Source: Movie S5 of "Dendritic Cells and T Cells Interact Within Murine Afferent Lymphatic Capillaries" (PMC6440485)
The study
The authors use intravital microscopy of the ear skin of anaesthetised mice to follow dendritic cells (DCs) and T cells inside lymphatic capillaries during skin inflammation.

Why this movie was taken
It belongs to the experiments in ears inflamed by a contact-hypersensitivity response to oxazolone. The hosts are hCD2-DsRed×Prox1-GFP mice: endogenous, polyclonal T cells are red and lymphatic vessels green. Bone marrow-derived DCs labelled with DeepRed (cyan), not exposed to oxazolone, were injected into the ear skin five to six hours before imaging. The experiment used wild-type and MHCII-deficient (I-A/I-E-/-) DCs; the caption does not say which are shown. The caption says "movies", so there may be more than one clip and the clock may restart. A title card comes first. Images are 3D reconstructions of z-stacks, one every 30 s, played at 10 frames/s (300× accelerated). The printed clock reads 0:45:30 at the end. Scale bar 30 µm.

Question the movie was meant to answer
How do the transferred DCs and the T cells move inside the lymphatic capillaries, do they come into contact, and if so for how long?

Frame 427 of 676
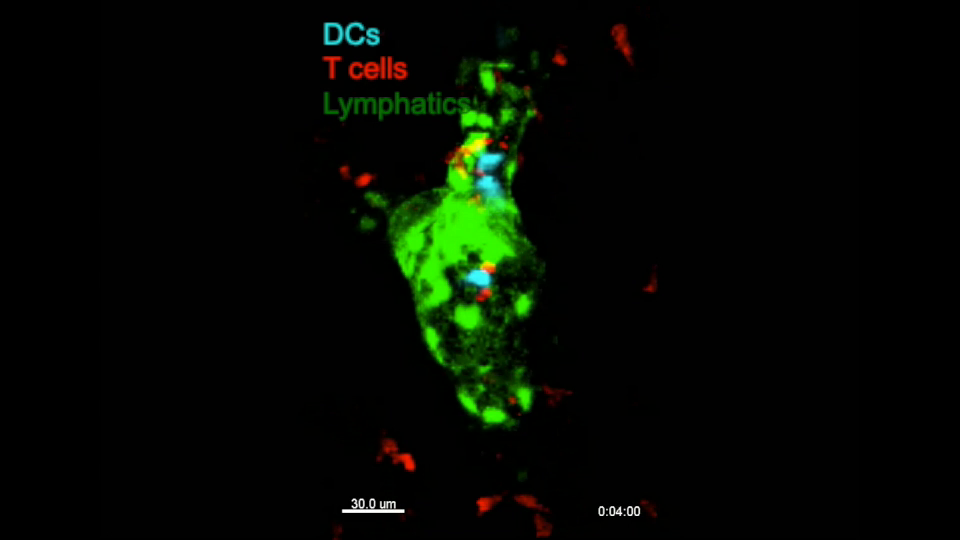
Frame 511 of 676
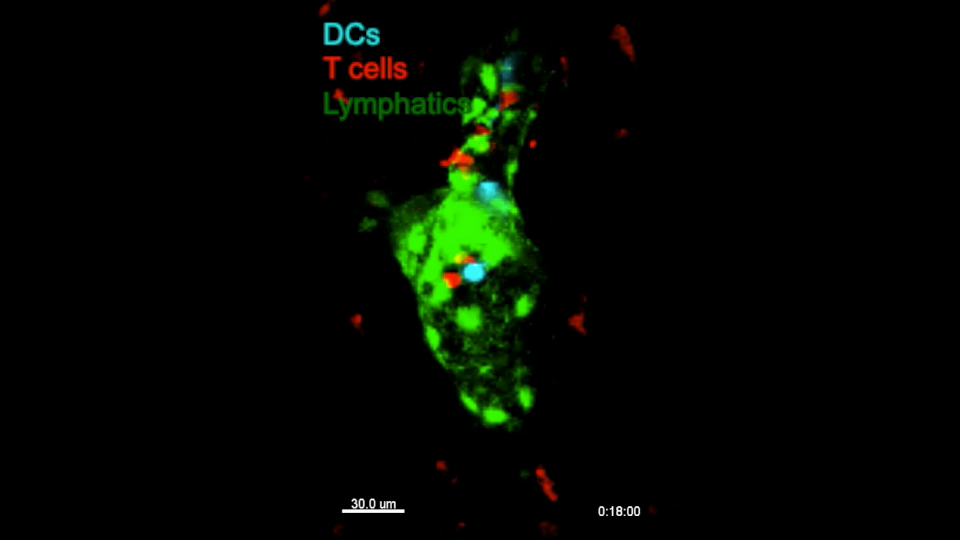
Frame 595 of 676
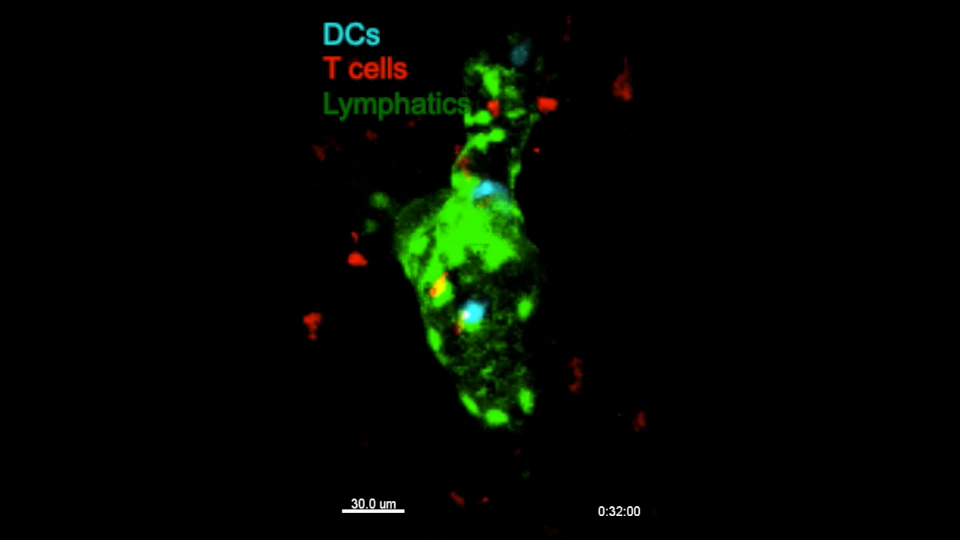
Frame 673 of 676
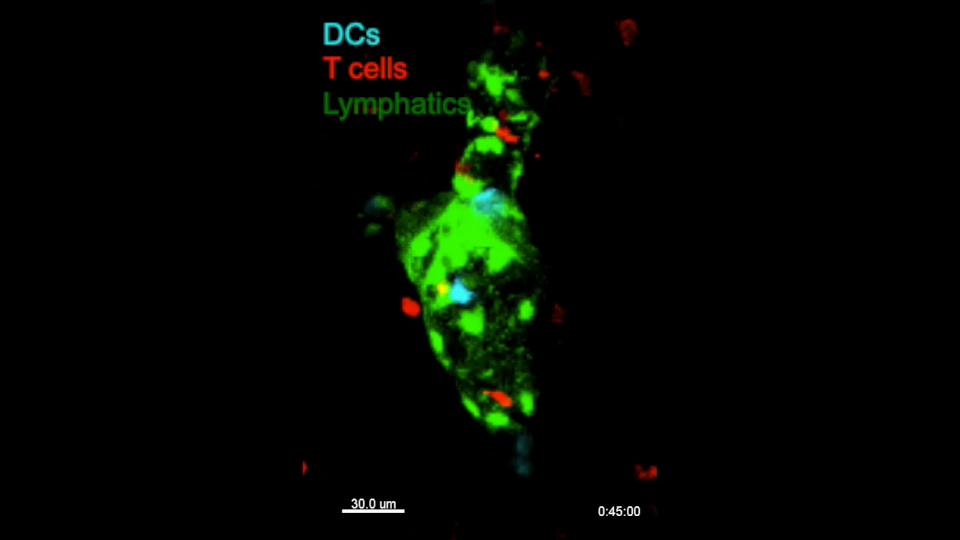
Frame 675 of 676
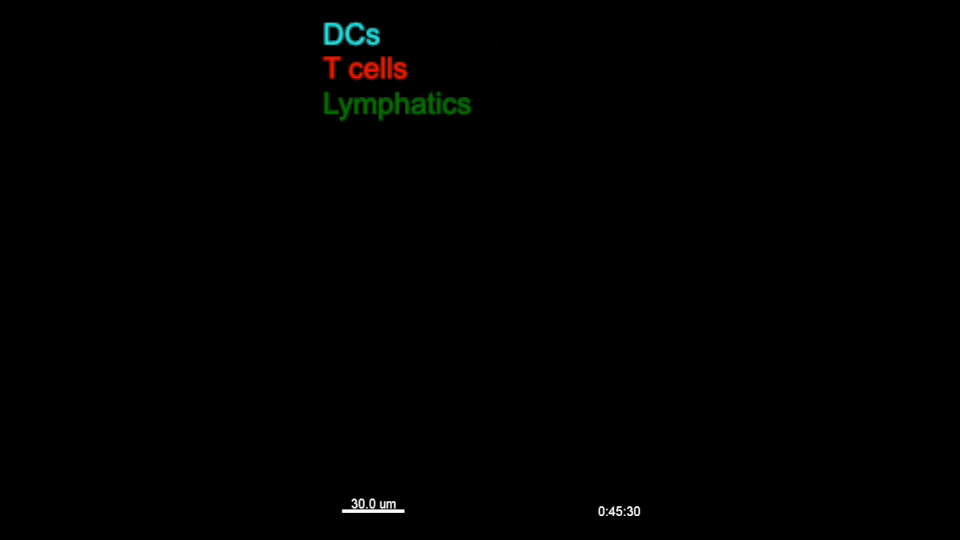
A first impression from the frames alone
A mobile T cell stays with one DC for at least about 35 min in a movie titled 'short-lived interactions'. Frames: the dimmer T cell slides around the DC, changes sides and follows it with only small gaps until about 35:30, when it stretches thin and separates. The start was not recorded, so this is a minimum. The title leads one to expect brief contacts, and polyclonal T cells with unexposed DCs give little reason for long ones. Inference: renewable adhesion, rare antigen recognition (the DC spent hours in challenged skin) or confinement in a slow lumen could each explain it. Identity rests on size and brightness.

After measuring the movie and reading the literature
One long T cell contact, already counted
In a clip titled "short-lived interactions", one small T cell appears to stay against the same crawling dendritic cell for about 35 minutes; the paper already counts contacts this long as a rare class, and what holds the pair together was not tested.

Dendritic cells (DCs) leaving inflamed skin crawl in lymphatic capillaries and meet T cells there. The paper reports that most meetings are brief when T cells are polyclonal and DCs carry no added antigen. The reader noticed that the second clip offered as an example seems to show a long one.

Some tests cannot be run or went against the wider reading. The movie is a rendered view, so depth is lost, and antigen, calcium and adhesion were not measured. A sliding contact also proved not to be a distinguishing mark: two of three cognate pairs in Movie S6 also cover all sides of their DC, and the clip 1 pair of this movie mostly does not.

What is seen is one pair. The dimmer T cell lies within 1 µm of the DC outline in 63 of 71 timepoints over 35 min, and never more than 2.9 µm away. Shifting the two tracks in time, which keeps the small lumen but breaks the pairing, gives 32% and at most 52%; without merged timepoints the figures are 88% against 28% and at most 62%. The DC keeps moving at about 8 µm/min. A brighter T cell comes and goes (30 of 57 timepoints). At about 35:30 the dim cell thins, detaches and parks a few micrometres away. Merges at six moments leave room for an identity swap. Clip 1 also holds a contact of about 24 min, so both clips show contacts longer than the 10 min most last in the paper.

The class is known. The authors count about 5% of contacts above 30 min, all with wild-type DCs. Yet their plot has seven at about 43-45 min and none from about 28.5 to 43, so this pair was scored longer, split, or left out; its genotype is unstated.

The cause stays open. Renewable adhesion is favoured (about 50%): in the DTH experiment 17% of contacts with MHCII-deficient DCs exceed 30 min. Rare antigen recognition remains likely enough (about 25%), because in the CHS experiment the long tail is wild-type only (7 of 174 against 0 of 196). Confinement adds to the contact but does not reach it.

The finding is therefore real but small: an example that sits badly under its title, belonging to a class in print. Time in contact and DC genotype in the original stacks would show how this pair was scored.

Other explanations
1. Rare antigen recognition, about 25%. For: 7 of 174 WT contacts against 0 of 196 deficient exceed 30 min (read from Figure 2E; my Fisher p=0.005, a check, not independent and chosen after looking). Circling pairs also occur among cognate S6 pairs. Against: DCs not pulsed or exposed; the authors call cognate contact unlikely; genotype of this DC unstated.
2. Confinement or a shared wall niche as main cause, about 15%. For: the DC ranges over only about 22 x 22 µm; chance contact is 28-32% and up to 62%; the T cell parks nearby afterwards. Against: observed 88% exceeds every shift.
3. Identity swap or depth gap, about 10%. For: six merges, projection. Against: the dim and bright blobs keep their difference on both sides of most merges.
Drift or duplicated frames: rejected.

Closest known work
PMC6440485 (source, opened): same system and the same rare >30 min class. Left over: only that one illustrative "short-lived" clip appears to hold such a contact.
PMC8161367 (passages opened): review from the same group; intralymphatic contacts longer with cognate antigen, capillary flow slow. Differs: no account of long contacts without added antigen in the passages read.
PMC6682365 (passages opened): lymph node, naive OT-II cells, conjugates >=20 min partly ICAM-1 dependent, none with polyclonal CD4 cells. Differs in site and T-cell state.
Not opened: PMC10452152 (search result) and Teijeira 2017 (cited in the supplement), on LFA-1/ICAM-1 in lymphatic crawling, not DC contact.

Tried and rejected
Sliding versus fixed-side contact as two kinds: proposed from one pair each, then rejected when the clip 1 pair and two more S6 pairs were measured. Median bearing change is still largest here (17 against 3-11 degrees per 30 s), but magnification and crowding differ between clips.
First segmentation jumped to another DC and was replaced. Matching clip 2 to a row of Figure 2D gave no safe match. Inferring a WT DC from duration was dropped because no 35-min dot is plotted. S4 could not be tracked (yellow over green).

